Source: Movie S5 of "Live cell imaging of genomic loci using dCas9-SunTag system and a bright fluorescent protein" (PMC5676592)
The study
The authors combine nuclease-dead Cas9 (dCas9) with the SunTag signal-amplification system to label chosen genomic loci in live human cells, and compare three fluorescent tags: sfGFP, mNeonGreen and three tandem copies of mNeonGreen.

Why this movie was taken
It is one of three time series, one per tag, used to follow labelled telomeres in living nuclei by single-particle tracking. By file order this is the mNeonGreen one; no label in the frames confirms it. The cells are HEK293T, transfected with a telomere-targeting sgRNA, dCas9 carrying 24 GCN4 peptides, and an anti-GCN4 antibody fragment (scFv) fused to mNeonGreen. Green reports the scFv-mNeonGreen, both bound to dCas9-SunTag and unbound. Single panel, 38 frames, 512 by 512 pixels. The frame interval, total duration and scale are not given in the text available, and there is no clock or scale bar in the frames shown. Whether each frame is a single plane or a projection is uncertain.

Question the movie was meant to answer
How, if at all, do labelled telomeres move within the nucleus of a living cell over time?

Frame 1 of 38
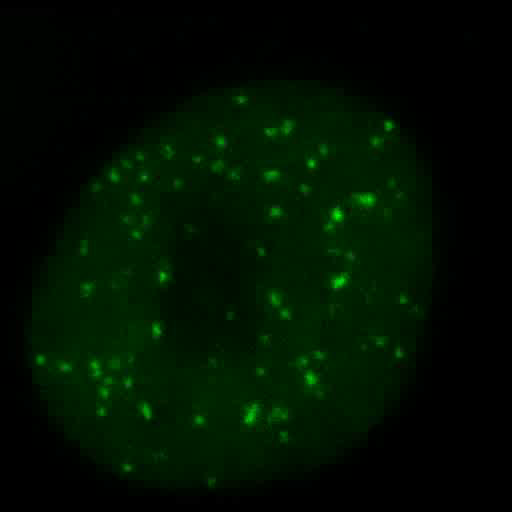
This interphase HEK293T nucleus carries its telomeres, the TTAGGG repeat arrays capping each chromosome, marked as discrete foci. The guide RNA brings dCas9 to the repeats without cutting them, and each dCas9 tail can recruit up to 24 scFv-mNeonGreen molecules. Because a telomere holds many target sites, the signal piles up into a bright spot above the haze of unbound scFv-mNeonGreen and unbound dCas9 complexes that fills the nucleoplasm; the surroundings are almost dark, so the probe is concentrated in the nucleus.

Roughly 60 to 70 foci are visible, scattered through the nucleus and reaching its edge. HEK293T cells are known to be near-triploid, with well over a hundred chromosome ends, so some telomeres are probably out of focus, too dim, or merged. The larger, brighter foci could be neighbouring telomeres, replicated sister ends or longer repeat arrays. A large central region excludes much of the haze and holds few foci, probably a nucleolus. The smooth oval outline and dispersed foci argue against mitosis.

Telomeres are tethered to long chromatin fibres, so in other cells they mostly jiggle within small territories. Tracking will test whether these do likewise, or whether some travel farther or move together; one frame cannot tell.

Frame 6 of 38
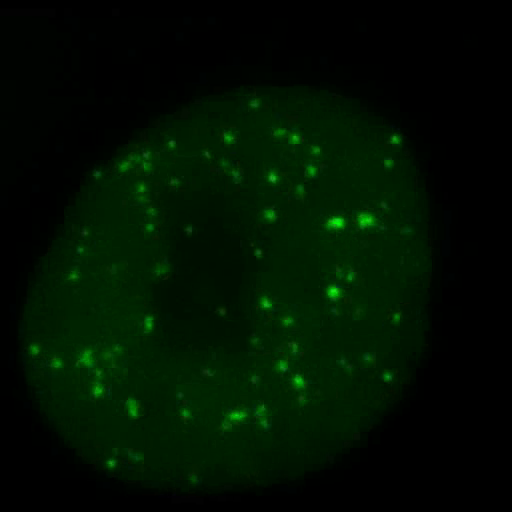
The telomeres travel together as the nucleus rocks, mostly clockwise in the image plane: foci near the top shift right, those on the right move down, those at the bottom move left, and those on the left move up. The net turn is roughly four to five degrees, but it is not steady: the nucleus swings back by about one and a half degrees in the second step, turns clockwise again, and slips back slightly in the last. Such order suggests the chromatin is being carried with the nucleus, probably turned by cytoskeletal forces acting through the envelope, although rotation or rolling of the whole cell would look the same because no cytoplasmic marker is present.

Local motion is layered on this rotation. Two foci to the right of the presumed nucleolus close up and then move apart, a bright focus on the right merges with its small neighbour, and the large lower focus changes shape. On the left nucleolar border, the upper focus splits, then spreads and dims, perhaps by leaving focus, while the lower one resolves into two at frame 4 and closes up again, so it probably holds two chromosome ends. These telomeres probably wobble on their own chromatin tethers; the merging may be only overlap in depth. Tracks need the rotation subtracted before diffusion is estimated.

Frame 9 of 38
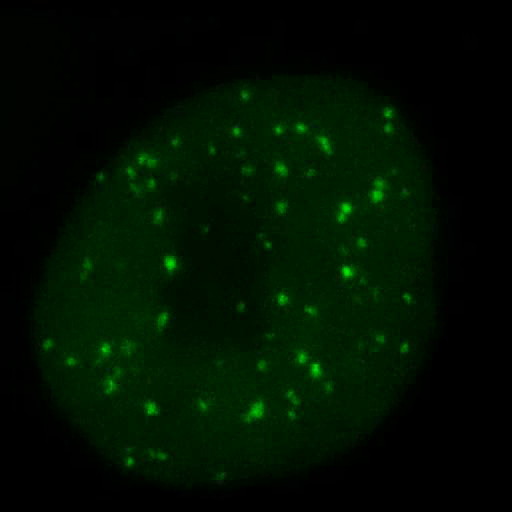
The nucleus has reversed its turn and now rotates counterclockwise by about four to five degrees, spread almost evenly over all three steps, while drifting sideways and upward. Telomeres at the right edge rise, those at the bottom move right, and the top one moves left; the presumed nucleolus and nuclear outline shift with them. The clockwise turn is thereby almost undone. A back-and-forth swing suggests fluctuating, unbalanced cytoskeletal pulls on the envelope rather than steady spinning, although the whole cell could be rocking.

Some neighbours also change their spacing, which rigid rotation cannot do. Two telomeres at the upper right edge draw closer, and a nearby upper pair nearly merges. The merged bright focus on the right resolves into two, so its earlier merging was overlap or close approach, not lasting fusion. These are probably tethered fluctuations, though depth changes contribute. A blurred focus beside the nucleolus becomes compact and bright, most likely by moving into focus rather than gaining probe.

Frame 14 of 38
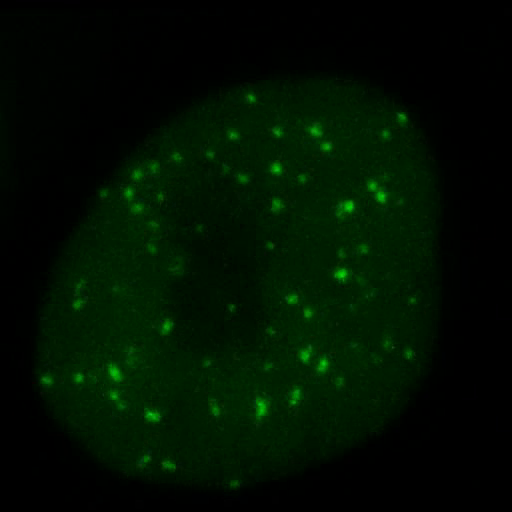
The nucleus keeps turning counterclockwise, but unevenly, and its earlier upward drift reverses. The first step carries telomeres on both flanks downward. Clear rotation dominates only the last two steps, when left telomeres descend while right ones rise and the top one swings left. Net motion is greatest on the left, where one edge focus descends about twice as far as its inner neighbour and the upper-left envelope moves inward. Rigid in-plane rotation cannot explain this, so the nucleus is probably also deforming or rolling slightly in depth.

The bright telomere on the left nucleolar border stretches, spreads and almost disappears over several frames. Its neighbour below stays bright, which argues against general bleaching; departure from focus is likelier than probe release. Elsewhere, the close pair at the upper right edge separates, while a focus right of the nucleolus briefly splits and recombines. These reversible changes fit tethered fluctuations or moving sister ends, though depth remains unresolved.

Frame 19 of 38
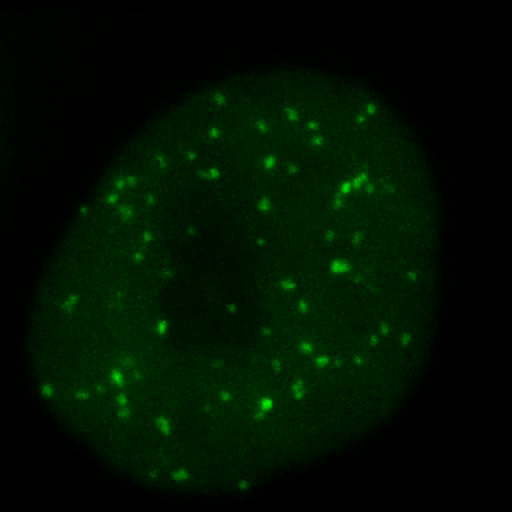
The nucleus keeps turning counterclockwise, by another five degrees or so. Telomeres at the top swing left, those on the left descend, those on the right rise and the bottom one moves right, while those beside the presumed nucleolus barely shift because they lie near the pivot. The turn quickens over the first four steps, then reverses in the last, when the nucleus slips back by about one degree. Such persistence followed by a brief recoil suggests sustained but unbalanced cytoskeletal force, although whole-cell turning remains possible.

Within this rotation, the brighter member of the upper pair spreads and then resolves into two separated telomeres, leaving three foci. It therefore probably held two overlapping ends, perhaps sister ends, rather than one long array. On the right, the bright focus parts from its dimmer partner while closing on the neighbouring pair, so they form a short chain. Rigid rotation cannot produce these spacing changes; tethered chromatin motion probably does, with depth shifts contributing. No focus visibly crosses the nucleus independently.

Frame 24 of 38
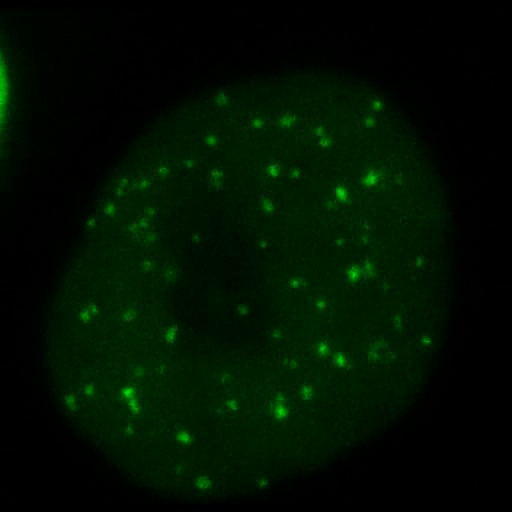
The nucleus makes another small counterclockwise turn, roughly three degrees, while drifting rightward. Most of the turn comes in the first two steps: left-edge telomeres descend inward and bottom ones move right. Right-edge telomeres rise, fall back a step later, then rise again by the end, so the turning force remains uneven and the nucleus may also be rolling or deforming.

The short chain on the right breaks up. Its brightest telomere roughly doubles its distance from the neighbouring pair, which itself merges into one focus. That earlier alignment was therefore transient, probably chance proximity of separately tethered chromosome ends. Nearby, a broad focus resolves into a compact bright telomere and a dimmer partner.

A much brighter neighbouring cell enters at the left margin in the last two frames, probably carrying more scFv-mNeonGreen because transient transfection gives uneven doses. It may be migrating, but stage drift could shift it and our nucleus together; drift could not produce the rotation or spacing changes.

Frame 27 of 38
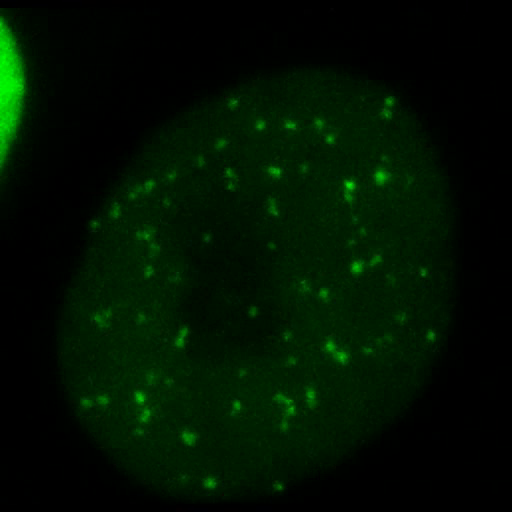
The nucleus rocks rather than rests: it swings back clockwise by a little over one degree in the first step, then turns counterclockwise by about two and a half in the next two, leaving only about one degree of net counterclockwise turn while it keeps drifting rightward. The turning force has probably flipped briefly and recovered. The bright neighbour advances about twice as far as our nucleus drifts and narrows the gap, so shared stage drift cannot explain all its motion; it is probably migrating or spreading. Its smooth, intense signal shows no resolved foci, consistent with excess unbound scFv-mNeonGreen masking its telomeres.

Local motion continues during this rocking. The upper right edge pair stays apart for two steps, then closes abruptly. The lower left edge pair swings its axis clockwise by roughly 25 degrees, against the nucleus's net turn, so independently tethered ends are probably shifting. The bright telomere at the lower left nucleolar border resolves from the first step into two touching foci that persist to the end, as it did briefly near the start of the movie; they may be sister ends or overlapping neighbours. The large lower focus spreads into a short cluster, although depth shifts could contribute. No telomere roams across the nucleus.

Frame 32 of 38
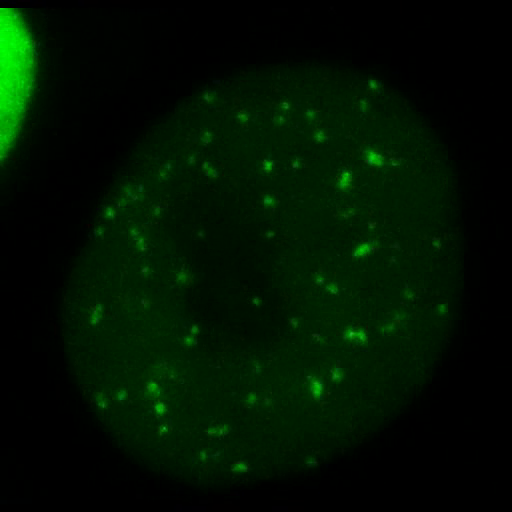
The nucleus resumes a sustained counterclockwise rotation, turning its telomeres by about five degrees. The turn starts slowly and builds over the following steps: top telomeres swing left, bottom ones move right and right-edge ones climb. The top-to-bottom sideways swing is larger than the left-to-right difference in climb, and the nuclear outline hardly turns with the telomeres, so the nucleus is probably also shearing or rolling as its chromatin turns. Renewed rotation is consistent with fluctuating cytoskeletal torque, although whole-cell turning is still not excluded. The neighbour's sideways jitter, including a brief retreat, closely matches that of our nucleus, and both shift upward. Stage drift or shared substrate movement therefore probably contributes to its displacement, though it still gains ground.

Telomere pairs rearrange beyond this turn. One pair to the lower right of the nucleolus swings its axis by roughly 35 degrees, and the upper right edge pair reopens. A bright right-hand focus fuses visually with its partner, while the lower cluster gathers into one compact focus. The nucleolar-border pair separates clearly yet stays together, fitting sister ends or tethered neighbours. Above it on the same border, the focus that had faded long before becomes visible again, so its telomere and probe were probably still there, out of focus. No telomere travels far independently.

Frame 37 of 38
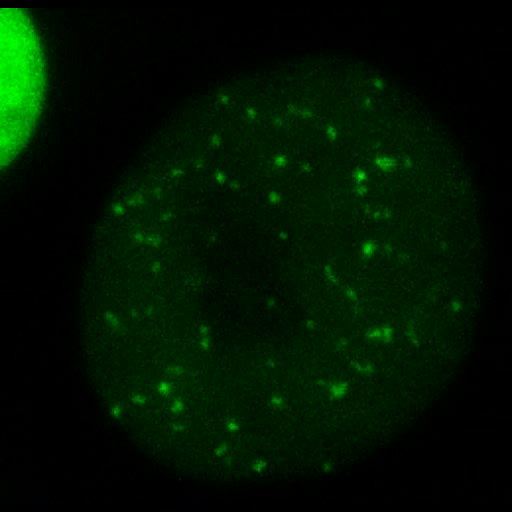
The nucleus's rotation slows to a net counterclockwise turn of only one or two degrees, because it swings back clockwise by about one degree in the third step, and sideways drift dominates. The drift is uneven: the nucleus slips back in the second step, then moves right. Bottom telomeres move right while top ones swing left in the fourth step, a small counterclockwise turn, but top and bottom then shift equally in the last, which is almost pure translation. The neighbour advances during the second-step retreat but barely moves in the last step, so shared stage drift cannot account for all the motion. The neighbour gains no clear ground overall.

Telomeres keep rearranging locally. The bright right-hand focus splits from its partner by the second step and stays apart, showing that their latest merging was also temporary. The elongated focus above it splits, compacts and splits again, while a pair right of the nucleolus closes and then stretches apart. The nucleolar-border pair stays together, fitting sister ends or tethered neighbours. One focus at the left envelope vanishes, and the focus on the upper left nucleolar border blurs and fades again, probably by leaving focus. Telomere motion here still looks like confined local movement carried by the nucleus.

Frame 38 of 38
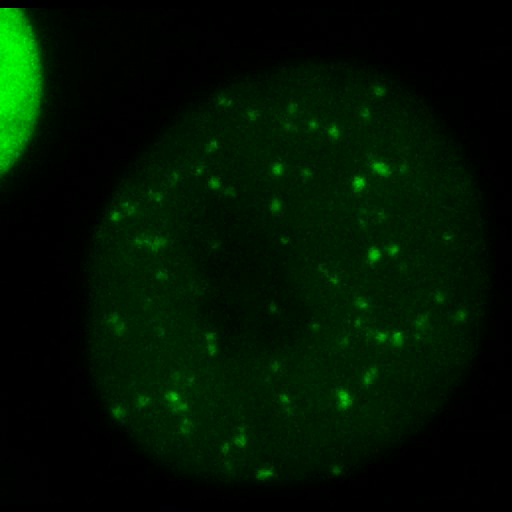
The nucleus and its neighbour both shift downward by a similar amount, which points to stage drift or shared substrate movement. The neighbour also pulls back sideways while our nucleus edges the other way, so they move partly independently. Lower telomeres move right while upper ones stay nearly in place, suggesting a further counterclockwise turn of about one degree. However, the two flanks descend almost equally, so the nucleus is probably also deforming or rolling.

Two lower-left telomeres draw together to little more than half their spacing, while the elongated upper-right focus compacts again. The bright right-hand telomere's partner becomes sharp and brighter without rejoining it, and the focus just below the upper-right group vanishes, either merging or leaving focus. The nucleolar-border pair remains together.

Telomeres in this movie are carried by a mostly counterclockwise, rocking nucleus while wobbling locally, as tethered chromatin should. No long independent journey is evident, but without a time or length scale, this motion cannot be converted into a diffusion rate.

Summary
The guide RNA brings dCas9 to telomeric repeats, and its GCN4 tail recruits many scFv-mNeonGreen molecules, so chromosome ends stand out above unbound probe. In this interphase nucleus, telomeres moved on two scales.

Together, they were carried by the nucleus. It turned four to five degrees clockwise by frame 6, almost undid this by frame 9, then turned mostly counterclockwise, fastest in frames 14–18, 20–21 and 28–32, with brief clockwise swings of about one degree at frames 18–19, 24–25 and 34–35. From frame 9 to frame 38 the net turn of the telomeres was roughly 20 degrees, with rightward drift. The nuclear outline turned only about a third as far and became rounder, so the nucleus also deformed or rolled. Fluctuating cytoskeletal forces on the envelope probably drove this, but whole-cell turning is not excluded. Stage drift may explain some translation, not rotation.

Individually, telomeres changed spacing, merged and separated, most likely because each is tethered to its own chromatin fibre. Depth changes probably also made foci blur or vanish: one focus on the left nucleolar border brightened, faded by frame 15, returned near frame 32 and faded again. Overall signal fell only about a tenth, too little for bleaching to explain this. A much brighter neighbour entered at frames 23–24, its telomeres unresolved. Times are frame numbers because no interval is given.

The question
The movie answers the question partly. Labelled telomeres do move, and over many frames most of their displacement is shared with the nucleus. Over 28 frames a typical followed telomere was displaced by about 9% of the nucleus's length; with shared rotation and drift subtracted, only about 2% remained. This remainder roughly doubled between one frame and 28, so it grew far more slowly than free diffusion would, which fits confined motion and matches the confined diffusion tracked for dCas9-labelled telomeres in HeLa cells (PMC9302598). Individual movement is real, because rigid rotation cannot change spacing: the right-hand focus leaves its chain in frames 19–24, and another, lower on the right, fuses visually with a partner by frame 32 and is separate again by frame 38. No telomere visibly crosses the nucleus alone.

Crowded, blinking foci can be confused with neighbours, which would exaggerate confinement, and nuclear deformation is still included in the remainder. A diffusion rate would need the frame interval, pixel size and depth information. The sibling time series also show nuclei turning unevenly, about five degrees clockwise with sfGFP and eleven counterclockwise with three copies of mNeonGreen, but one nucleus per tag cannot show how typical this is.

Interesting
First, the nucleus rocks, reversing several times within a mainly counterclockwise turn. This could reflect unbalanced motor or actin forces acting through the envelope. I am confident of the rotation, but not its cause. That the telomeres turn farther than the outline suggests more than a rigid turn of the whole cell. Labelling the cytoplasm and envelope would separate nuclear from whole-cell turning; inhibiting dynein or actomyosin, or disrupting LINC complexes, would test the drive.

Second, a focus at the lower-left nucleolar border opens briefly into two near frames 3–4, closes, then reopens by frame 25, and the pair stays together through frame 38. It could be replicated sister ends or tethered neighbours. The pairing is clear, its identity uncertain. An S/G2 marker and a chromosome-specific subtelomeric label would distinguish them.

Third, two faint foci within the presumed nucleolus persist in frames 1, 9, 24, 32 and 38, moving with it. They could be acrocentric short-arm telomeres, whose arms carry the nucleolar organizer regions (PMC6942050), or telomeres lying above or below it. Confidence in that identity is low; a nucleolar marker, acrocentric probe and z-stacks would test it.

